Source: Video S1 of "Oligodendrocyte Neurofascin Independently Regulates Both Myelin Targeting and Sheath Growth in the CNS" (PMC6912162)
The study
The authors use a zebrafish genetic screen, mutant mice and live imaging to study how oligodendrocytes choose what to myelinate and how their myelin sheaths grow, and test the roles of the adhesion molecules Neurofascin and Caspr.

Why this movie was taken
It is the wild-type description of one oligodendrocyte during the period of myelin sheath formation, made before any comparison with Neurofascin-depleted animals. The animal is a living, anaesthetised Tg(sox10:KalTA4, UAS:mEGFP) larva, about 2.5 days post-fertilization. Grey signal is membrane-tethered GFP, which outlines the cell and its processes; axons and neurons are not separately labelled. Single panel, lateral view of the spinal cord, anterior left, dorsal up. Confocal z-stacks, probably shown as maximum projections, were taken every 2.5 min; the printed clock (hours:minutes) runs from 00:00 to 15:42. The movies were aligned to correct for animal movement. There is no scale bar in the frames seen. Other labelled cells may be partly in view.

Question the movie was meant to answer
What do the different processes of a single oligodendrocyte do over time, and how does the timing of their activities compare?

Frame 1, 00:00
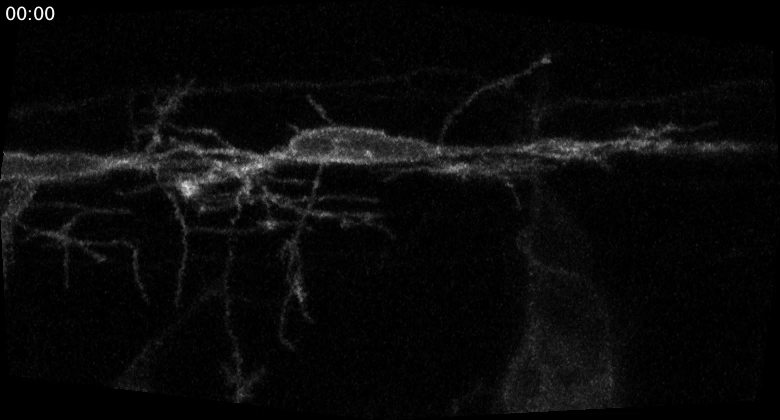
This is an oligodendrocyte early in choosing what to myelinate. In the spinal cord, such a cell sends out many fine processes that sample axons and neuronal cell bodies. Some contacts are withdrawn, while others are stabilised, wrap around the axon and lengthen along it as sheaths, which speed conduction and support the axon. Adhesion molecules are candidates for guiding these choices: Neurofascin acts on both glial and axonal sides, and Caspr sits on the axon where sheath edges attach. This wild-type recording asks whether one cell's processes explore, ensheathe, elongate and retract in step or each on its own schedule.

At the start, the cell is already highly branched. Membrane-tethered GFP outlines an elongated soma and an arbor reaching mostly ventrally, with a few dorsal branches. Several slender processes cross the cord dorsoventrally and look exploratory; others run anterior–posterior or turn sharply into that direction, probably following unlabelled axons. The broader membrane along the soma's level, with brighter edges in places, could be early wrapping of a large axon, overlapping processes or a neighbour's membrane. One frame cannot separate nascent sheaths from processes lying along axons; persistence, widening and lengthening will. The large, dim profiles ventrally probably belong to other labelled cells.

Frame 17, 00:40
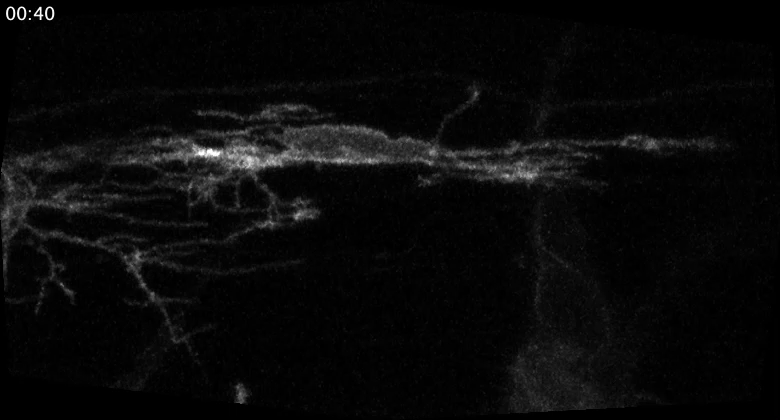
The oligodendrocyte is trading cross-cord exploration for processes aligned along the axon tracts, and doing so unevenly. The ventral process beneath its soma persists to about 00:20, then shortens within minutes to a stub, re-extends briefly around 00:32 and withdraws again. The posterior dorsal process shortens more gradually. Meanwhile, anterior–posterior strands persist or multiply on both sides of the soma, and short longitudinal branches appear dorsally. Rapid cytoskeletal remodelling probably withdraws unstabilised contacts while axonal adhesion holds others, but none is yet clearly a sheath.

The longest ventral process was probably not this cell's. It is thickest and most branched at its ventral end, and from about 00:20 its thin upper end, which had reached our trunk, retreats steadily ventrally until only a bright remnant is left at the edge of view, as a process rooted in a cell below would. The anterior membrane I considered possible wrapping was at least partly a neighbour: its elongated body resolves by 00:12, then shifts to the anterior edge. The large branched anteroventral process joins that cell, probably of the same lineage, while the short twigs on the anterior trunk belong to our oligodendrocyte.

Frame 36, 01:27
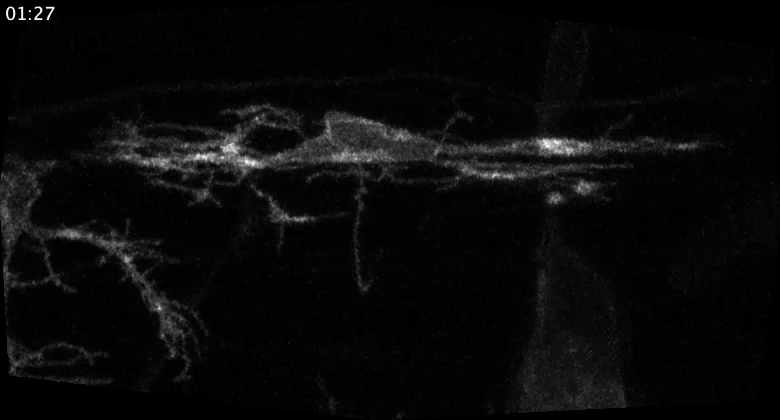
The oligodendrocyte holds its longitudinal contacts while it continues to probe elsewhere, so commitment to axon tracts has not ended exploration. Its anterior and posterior strands persist for the whole interval but keep rearranging, and the posterior ones resolve into straighter, parallel strands. These are better candidates for nascent sheaths, though paired membrane edges are not yet clear. By contrast, a long ventral process appears beneath the soma within the last seven minutes or so, fast enough to suggest actin-driven protrusion. The anteroventral twig is repeatedly remodelled, then ends with a branch running posteriorly, perhaps along an axon. A rounded gap widens among the anterior branches next to the soma; they may be skirting an unlabelled cell body.

The neighbour withdraws most processes reaching toward this cell while its ventral branch becomes bushier, so the two arbors separate, possibly through mutual repulsion.

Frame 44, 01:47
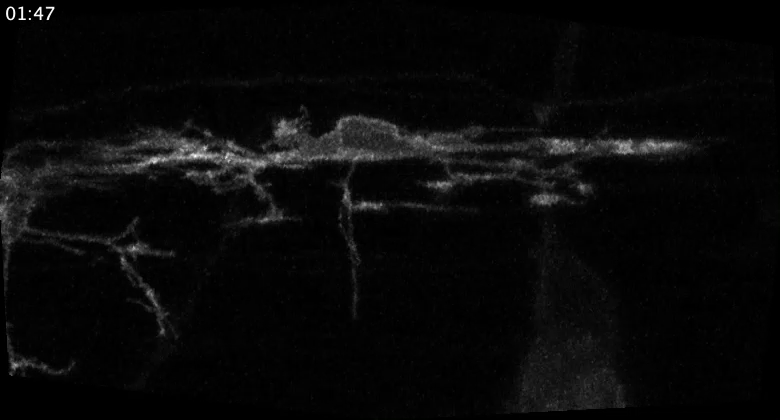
The oligodendrocyte is turning an exploratory process into a possible axon contact. The ventral process beneath the soma survives the whole interval, fluctuating in length. Between about 01:40 and 01:45 it puts out a straight, posterior-running branch from its proximal shaft, while the tip stays extended below. The right-angle turn suggests it met an axon, but wrapping is not yet evident.

Other processes follow their own schedules. The anteroventral twig loses its earlier posterior branch within minutes, then ends in a short longitudinal crossbar, as if retesting the same level. The branches skirting the gap by the soma collapse into a compact tuft, so that contact was transient. Meanwhile the upper posterior strand brightens along its distal length, consistent with membrane accumulating in a nascent sheath.

The neighbour's ventral branch loses its bushy end. Longitudinal strands now bridge the two cells, though their owner is unclear, so my suggestion of separation by mutual repulsion is weakened.

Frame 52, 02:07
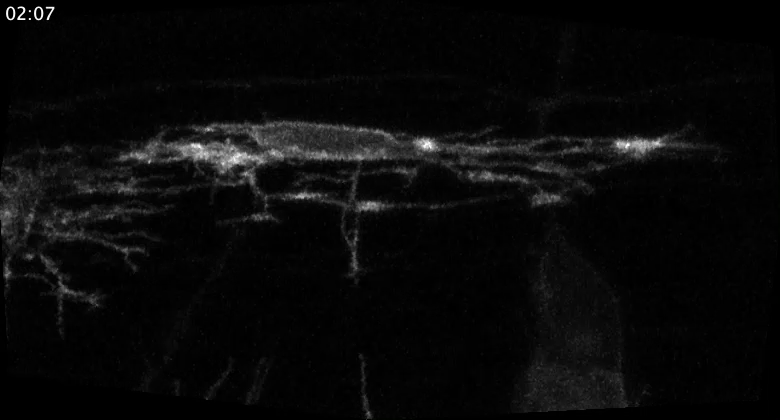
The oligodendrocyte strengthens one ventral contact while still testing others. The process beneath the soma keeps its posterior branch, which lengthens into a thin strand. From about 01:52 its shaft also sprouts anterior branches: an oblique one is gone by 02:05, while at the posterior branch's level an anterior strand brightens. Membrane now extends both ways along one line, as expected if it is following an axon. Part of the anterior strand may come from the anteroventral twig, whose own crossbar lengthens, then shortens. The free ventral tip is still sampling: at 02:02 it comes nearly end to end with a process rising from a cell below, then by 02:07 that process has bent aside and drawn back and our tip has shortened too.

The compact tuft reopens by 01:50 into anterior branches. Between 02:00 and 02:05 the soma stretches anteriorly into the gap beneath them, probably through cytoskeletal remodelling, so an unlabelled cell body there now seems less likely.

The upper posterior strand's distal brightness condenses into a short patch, weakening my nascent-sheath reading. The neighbour rapidly regrows a fan of branches, and other processes probe from below.

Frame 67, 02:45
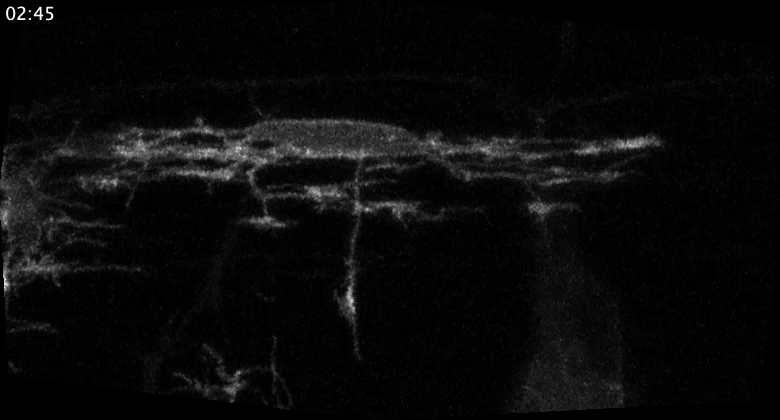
The oligodendrocyte now runs exploration and axon contact on the same process. The ventral process beneath the soma keeps its longitudinal branches, while its tip forks and tests two or three routes until about 02:37, then resolves into one longer shaft with a bright swelling, so the shortening seen at 02:07 was temporary. Its posterior branch loses its thin far end but thickens near the shaft, so contact there is held without lengthening.

The anteroventral twig's crossbar stays at one level throughout, brightens, lengthens by 02:40, then partly shortens. This persistence makes it a better sheath candidate, though wrapping is not resolved. The twig also appears to feed the anterior strand.

The upper posterior strand loses a brief dorsal sprout and its thin tip as its bright patch spreads into a longer, straight segment, partly reviving the nascent-sheath idea. Dorsal spikes anterior to the soma fold back among longitudinal strands, and the soma briefly shortens, then re-extends, so its outline is also labile.

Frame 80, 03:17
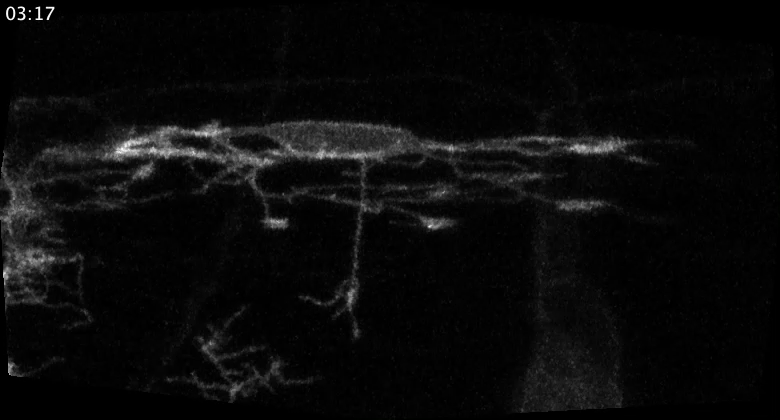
The oligodendrocyte concentrates membrane into short, axon-aligned segments while its long explorer is still testing territory. A straight branch of the labelled arbor below meets the explorer's main tip between about 02:47 and 02:52, and a gap separates them by 02:55. The explorer's anterior side branch, out by 02:50, appears to reach the same arbor at 03:00, then at 03:02 touches a fine thread descending from this cell's own anteroventral crossbar. By 03:07 the side branch has shrunk to a curled stub with a tufted end, the main tip has shortened, and the other arbor has drawn in. Contacts this brief fit mutual avoidance, though ordinary turnover could look the same.

The anteroventral crossbar casts thin extensions around 03:00 but ends short, thick and bright, stabilised but not elongating. Similar segments appear posterior to the ventral shaft by 02:50 and on a lower posterior branch by 03:00, after a more anterior patch there vanishes. All three persist with abrupt edges, making them good nascent-sheath candidates. The upper posterior segment also persists, with a thin tip extending beyond it.

By contrast, the anterior strand beneath the soma loses its bright thickening, so that membrane accumulation was transient.

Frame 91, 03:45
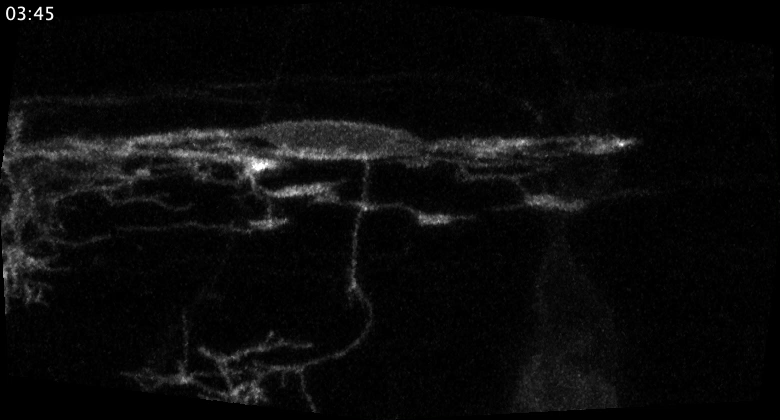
The oligodendrocyte keeps several short axon-aligned segments while another cell's branches, rather than its own explorer, make the next contacts. Our ventral process loses its tufted end by 03:27, and its tip then stays at nearly the same depth. A branch of the lower labelled arbor comes up to that tip at 03:35 and has drawn away at 03:37. By 03:40 a second, curved branch with a free end rises from the same arbor, and from 03:42 to 03:45 it is joined to our tip. Renewed approach within minutes weakens my mutual-avoidance reading; repeated sampling, here by the other cell, fits better.

The anteroventral crossbar lengthens until about 03:30, then shortens but holds its level, while a thin strand from the neighbour's side advances along that level, so both cells may be following one axon. The segment posterior to the ventral shaft persists. The lower posterior segment's bright membrane shifts toward the soma after 03:35, so contact there is still remodelling. Beneath the soma, the anterior strand regains a thick segment by 03:40, which means its earlier loss was not final. An anterior patch instead brightens, then fades by 03:45. Wrapping remains unresolved.

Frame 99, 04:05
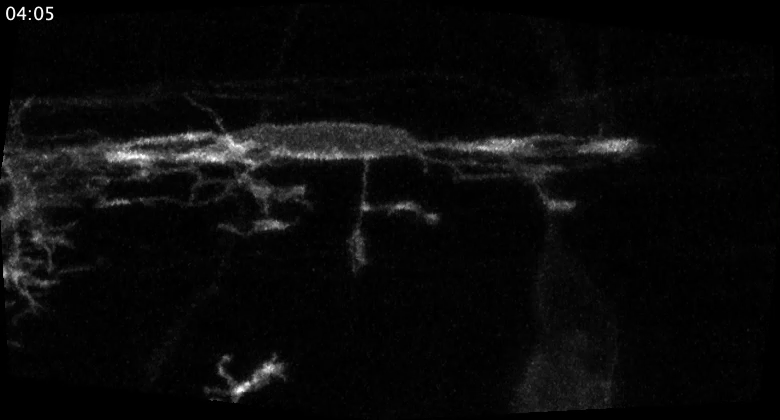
The oligodendrocyte loses its farthest contact when the other cell's branch pulls away, while it holds most of its short axon-aligned segments. The bridge to the lower arbor breaks between 03:47 and 03:50. The curved branch stays with the lower arbor and shortens, and that arbor then collapses to a compact remnant. Our ventral process loses only about a tenth of its length by 04:05 and thickens distally into a club by 04:02, so the bridge was the other cell's. Its retreat after contact partly revives contact-induced withdrawal, though ordinary turnover remains possible.

Anteriorly, a new ventral process appears by 03:47, overshoots the crossbar's level, turns along it by 03:55 and is largely gone by 04:02. The neighbour's strand also leaves that level, but the thick crossbar stays, probably held by axonal adhesion. The segment beneath the soma shrinks to a tuft clearly fed by the anteroventral twig, and the lower posterior segment shortens on its stalk. These are therefore still reversible contacts, even as membrane brightens in the strands anterior to the soma and a dorsal sprout emerges there.

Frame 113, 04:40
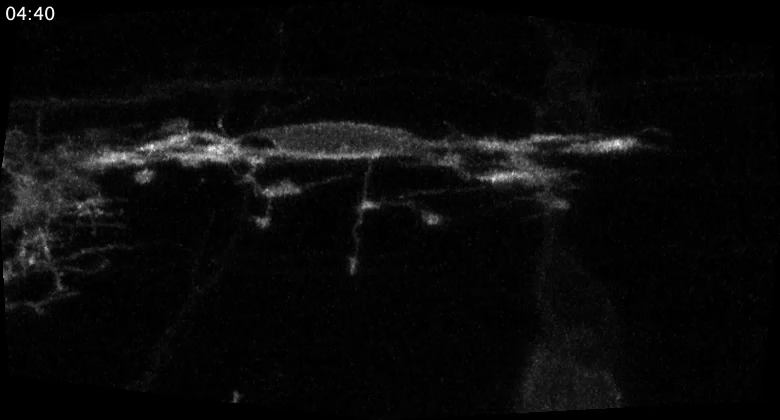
The oligodendrocyte is redistributing its bets: several ventral sheath candidates shrink while membrane builds up in the longitudinal strands nearer the soma. The anteroventral crossbar stays thick until about 04:27, then contracts to a knob by 04:40. The segment posterior to the ventral shaft ends as a bright bead on a thin stalk. The lower posterior segment lengthens around 04:17–04:22, then shortens. Their earlier persistence therefore did not establish ensheathment. Just above that last segment, a new axon-aligned segment appears by about 04:22 and brightens through 04:40, probably a newly strengthened contact.

The ventral explorer's club thins as its tip extends and branches by 04:17, then simplifies, so the club was a reversible membrane store or a folded tip.

Anteriorly, the long strand between the cells loses its connection to our twig; the remainder, joined to the neighbour, extends and then withdraws, so much of it was probably the neighbour's. A compact patch beneath our anterior bundle persists. The lower arbor retracts almost out of view without our explorer touching it, which favours independent turnover.

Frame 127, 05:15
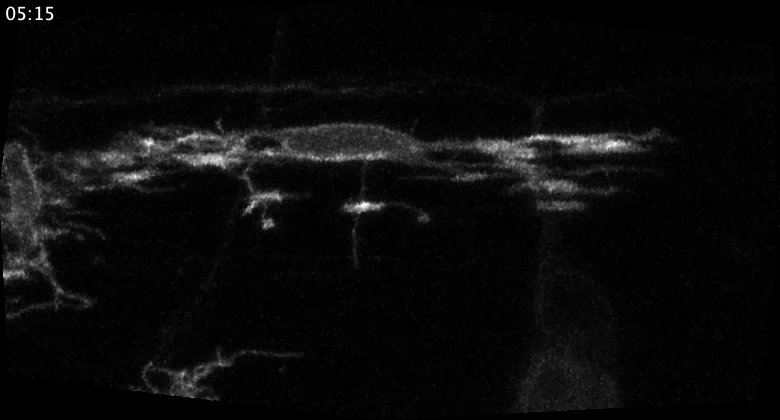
The oligodendrocyte is gathering membrane at selected axon-level contacts, turning thin branches into short parallel segments. On the ventral process beneath the soma, a small bead at the branch point becomes a bright anterior–posterior crossbar by 04:52 and holds through 05:15. Meanwhile, the bead at the end of its posterior branch dwindles and the ventral tip lengthens, then shortens. Membrane is probably being invested where the process crosses an axon rather than at its tips.

Posteriorly, the lower strands resolve by 04:57 into stacked segments that persist, so the lower one's earlier shortening was not abandonment. The upper segment stays put while its thin tip extends by 04:52, withdraws by 05:02 and extends again, exploring beyond a stable contact. The anterior patch also elongates along the axon axis. By contrast, the anteroventral twig's crossbars keep resizing. Wrapping remains unproven.

The neighbour's soma comes into view and its fine processes keep turning over, while the lower arbor regrows without reaching our explorer.

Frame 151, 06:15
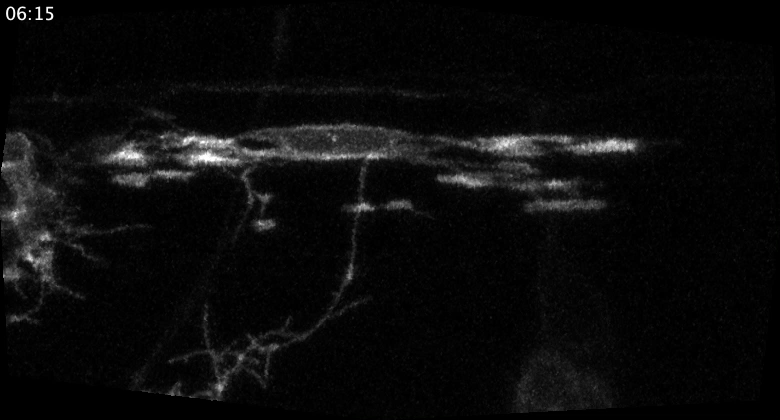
The oligodendrocyte is consolidating scattered membrane into discrete axon-aligned segments while its one long explorer reaches out again. Anteriorly, the diffuse strands sharpen into short, bright segments: the patch below the main bundle is a blunt segment by about 05:35, joined by a second along its level from 05:45. Posteriorly, the lowest segment lengthens in both directions by 06:15 and the one nearest the soma thickens. Such persistent, blunt-ended growth fits early sheath formation, though wrapping is still unresolved.

The ventral explorer shortens by 05:22, then extends again, fastest between about 05:35 and 05:40. At 06:00 a branch of the regrown lower arbor, only a short spike at 05:57, meets its tip; by 06:05 that branch runs past the tip posteriorly, so the link is mostly the other cell's process. It remains at 06:15 with side branches around it, and a contact lasting 15 minutes weakens contact-induced withdrawal. On the same process, the crossbar holds its level but shrinks late, while its posterior branch trades its distal bead for a short segment, probably a new contact along the same axon. The anteroventral twig's upper crossbar dwindles as its lower one persists, so neighbouring contacts on one branch have separate fates.

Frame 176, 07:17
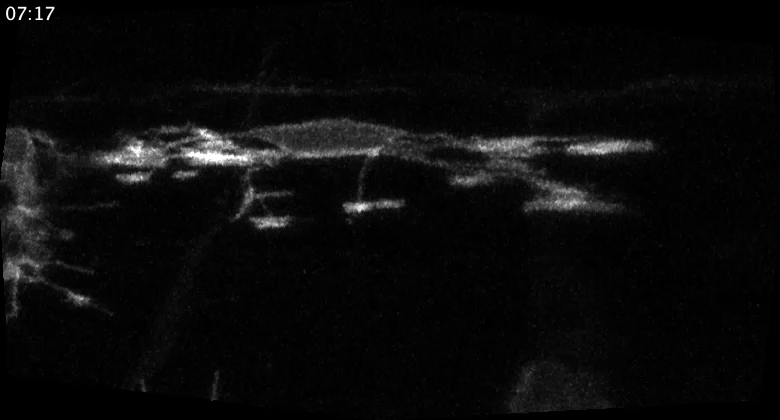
The oligodendrocyte is ending its long ventral exploration and keeping the axon-level contact on the same process. The explorer and the lower arbor part by 06:20; its distal shaft, already swelling, pulls back to a thick end by about 06:32, then shortens more slowly to a tiny spur at 07:17. Meanwhile the crossbar and the short segment behind it meet end to end and read as one bright bar on a stalk. Probably the distal shaft lost support while axonal adhesion held the contact, and some of its membrane may have been reused there.

The anteroventral twig thickens an oblique branch by 06:35 and lengthens its lower segment, while a thin branch reappears above. Posteriorly, the upper segment extends slightly and the lowest thickens and lengthens backward, but the one nearest the soma shrinks. The second anterior segment also shrinks, so not all candidates mature together. Wrapping remains unresolved.

The lower arbor withdraws gradually after separation, while the neighbour repeatedly extends and retracts long processes.

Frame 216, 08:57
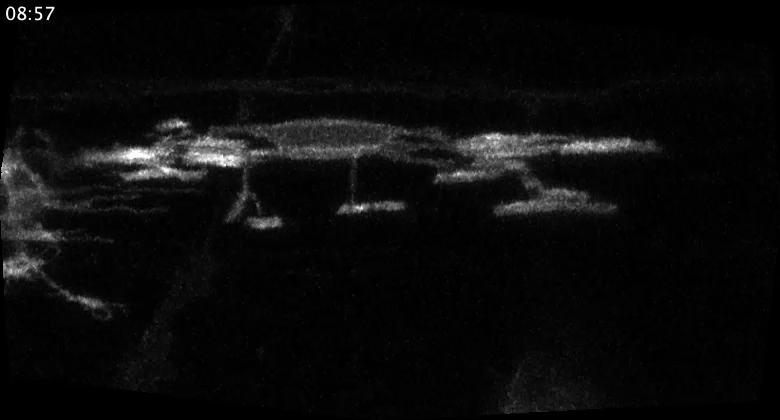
The oligodendrocyte has largely switched from exploring to consolidating: no new long explorer replaces the ventral one, whose last spur is gone, and most axon-aligned segments persist for the full 100 minutes. Consolidation does not mean uniform growth. The bar beneath the soma gains only slightly, at its anterior end, on a single thin stalk whose upper end shifts anteriorly until it stands upright. The lowest posterior segment lengthens by about a quarter toward the soma by about 08:17 and keeps that gain, while the one nearest the soma reverses its earlier shrinkage. Blunt segments on narrow stalks strongly suggest nascent sheaths, although wrapping itself is unresolved.

Anteriorly, the two segments at one level meet by 07:50 and stay joined, either as one contact spreading along an axon or as two that now abut. The anteroventral twig loses its upper branch but keeps a short, non-growing segment.

The neighbour keeps one thick longitudinal segment from 08:07 and sends out several fine parallel processes by 08:57, probably aligning with axons on a later schedule.

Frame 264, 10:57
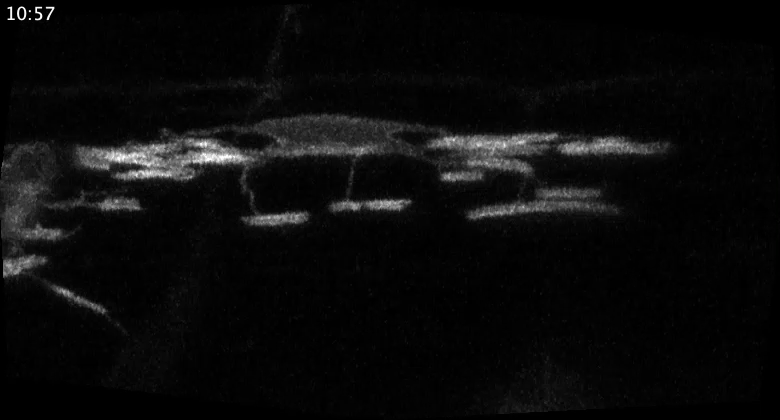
The oligodendrocyte is growing the contacts it kept and pruning side branches, with each segment on its own schedule. The anteroventral twig drops its oblique branch by about 10:37, leaving one thin stalk. Its segment, static until after 09:00, becomes about 1.6 times as long by 10:57, almost wholly by advancing its posterior end and mostly before 10:30, so a paused contact can resume growth. The bar beneath the soma gains only a little, at its anterior end. The lowest posterior segment extends toward the soma, while the one nearest the soma shortens. Slow growth at blunt ends on slender stalks is what sheath elongation should look like, probably driven by membrane delivery along a wrapped axon, though wrapping is still unresolved. A small dorsal sprout anterior to the soma coils, shrinks and is gone by about 09:57.

The neighbour supports the later-schedule idea: of its long, fine processes, one thickens partway along by 09:37, then loses its thin tip to leave a blunt axon-aligned segment. Its oblique ventral process also loses its looped tip and straightens, so thin tips there are sampling before membrane accumulates.

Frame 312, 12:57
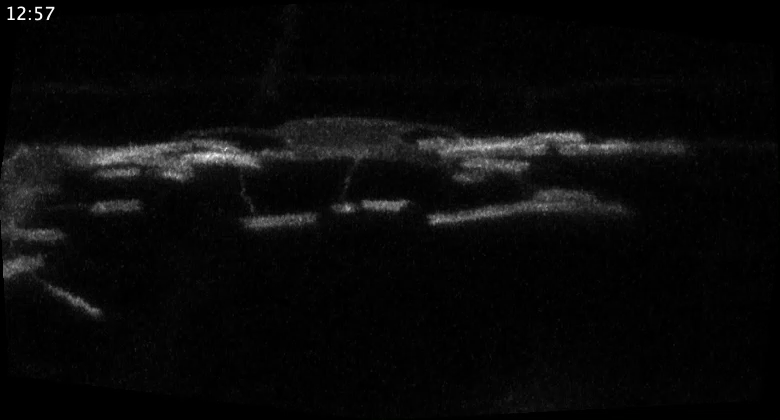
The oligodendrocyte now puts growth into only a few of its contacts and sends out no new long explorer. The lowest posterior segment lengthens steadily toward the soma and a little at its far end, making it the fastest grower. The upper posterior segment, the anterior bundle and the anteroventral segment gain less. This is probably sheath elongation fed by membrane delivery, with local axonal signals or adhesion helping set each rate.

Other contacts are still being pruned. The bar beneath the soma separates into a shrinking piece at its stalk and a stable posterior piece, and the lower anterior segment divides by about 12:17. Each parts close to where its two pieces had met, so each was probably two adjacent contacts. The short posterior segment nearest the soma also dwindles. Above the growing posterior segment, the stacked one becomes a low dome, perhaps bending around an unlabelled structure.

The neighbour withdraws the thin tip of its oblique process by 11:17 but keeps its blunt segments. The whole field dims in a single step at about 11:20, an imaging change, so brightness cannot be used to judge membrane loss.

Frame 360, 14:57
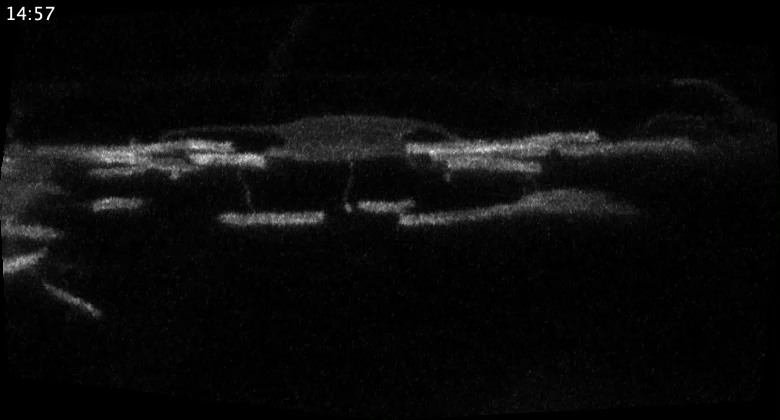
The oligodendrocyte is now mainly elongating the contacts it kept, while the losers shrink to remnants. The lowest posterior segment advances steadily toward the soma and barely moves at its far end. The anteroventral segment grows mostly anteriorly, and the upper posterior segments gain less. This asymmetry suggests that each growing edge is regulated locally, probably by adhesion and the axon membrane ahead of it, rather than by one cell-wide rate.

The stalk piece beneath the soma shrinks to a bead while its posterior neighbour lengthens slightly, supporting separate contacts. The short posterior segment nearest the soma dwindles to a spur, as the one just above it lengthens. The divided anterior segment nearly closes its gap, so that division may have been a temporary narrowing. The stacked dome blends into the lowest segment as a smooth swelling, perhaps membrane spread over an unlabelled structure.

The neighbour's segments hold. From the posterior edge, another cell's fine processes come and go, so exploration continues nearby on a later schedule.

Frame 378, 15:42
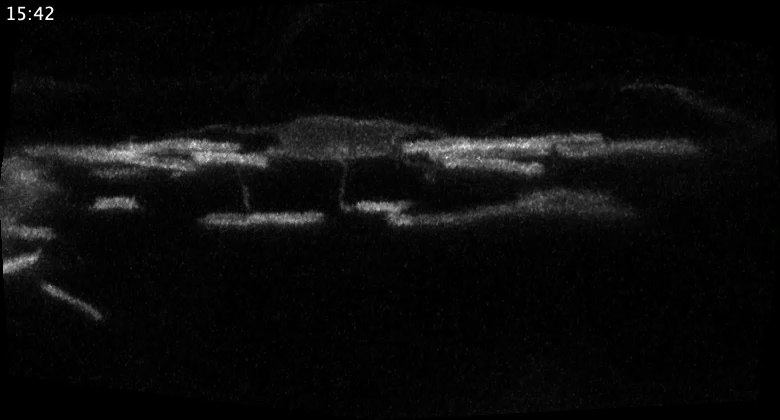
The oligodendrocyte ends the recording elongating the contacts it kept, while sending out no new explorer of its own. The anteroventral segment advances steadily at its anterior end and hardly moves posteriorly, and the lowest posterior segment creeps farther toward the soma, now slightly underlapping the bar piece above it. The upper posterior segments gain little. Edge-by-edge growth again favours local control, probably by adhesion and membrane delivery, although wrapping is still not resolved.

Beneath the soma, the stalk's shrunken bead becomes a small foot that reaches the posterior bar piece by 15:42. This weakens my separate-contacts reading: the stalk may have fed that piece all along through a thin bridge.

By contrast, another cell's processes enter from the posterior side: one runs along a stepped path from about 15:12 to 15:20, retreats from 15:22, is out of view by 15:37 and reaches in faintly again at 15:42. Exploration thus turns over in minutes, while the retained segments here have grown over hours, each at its own rate.

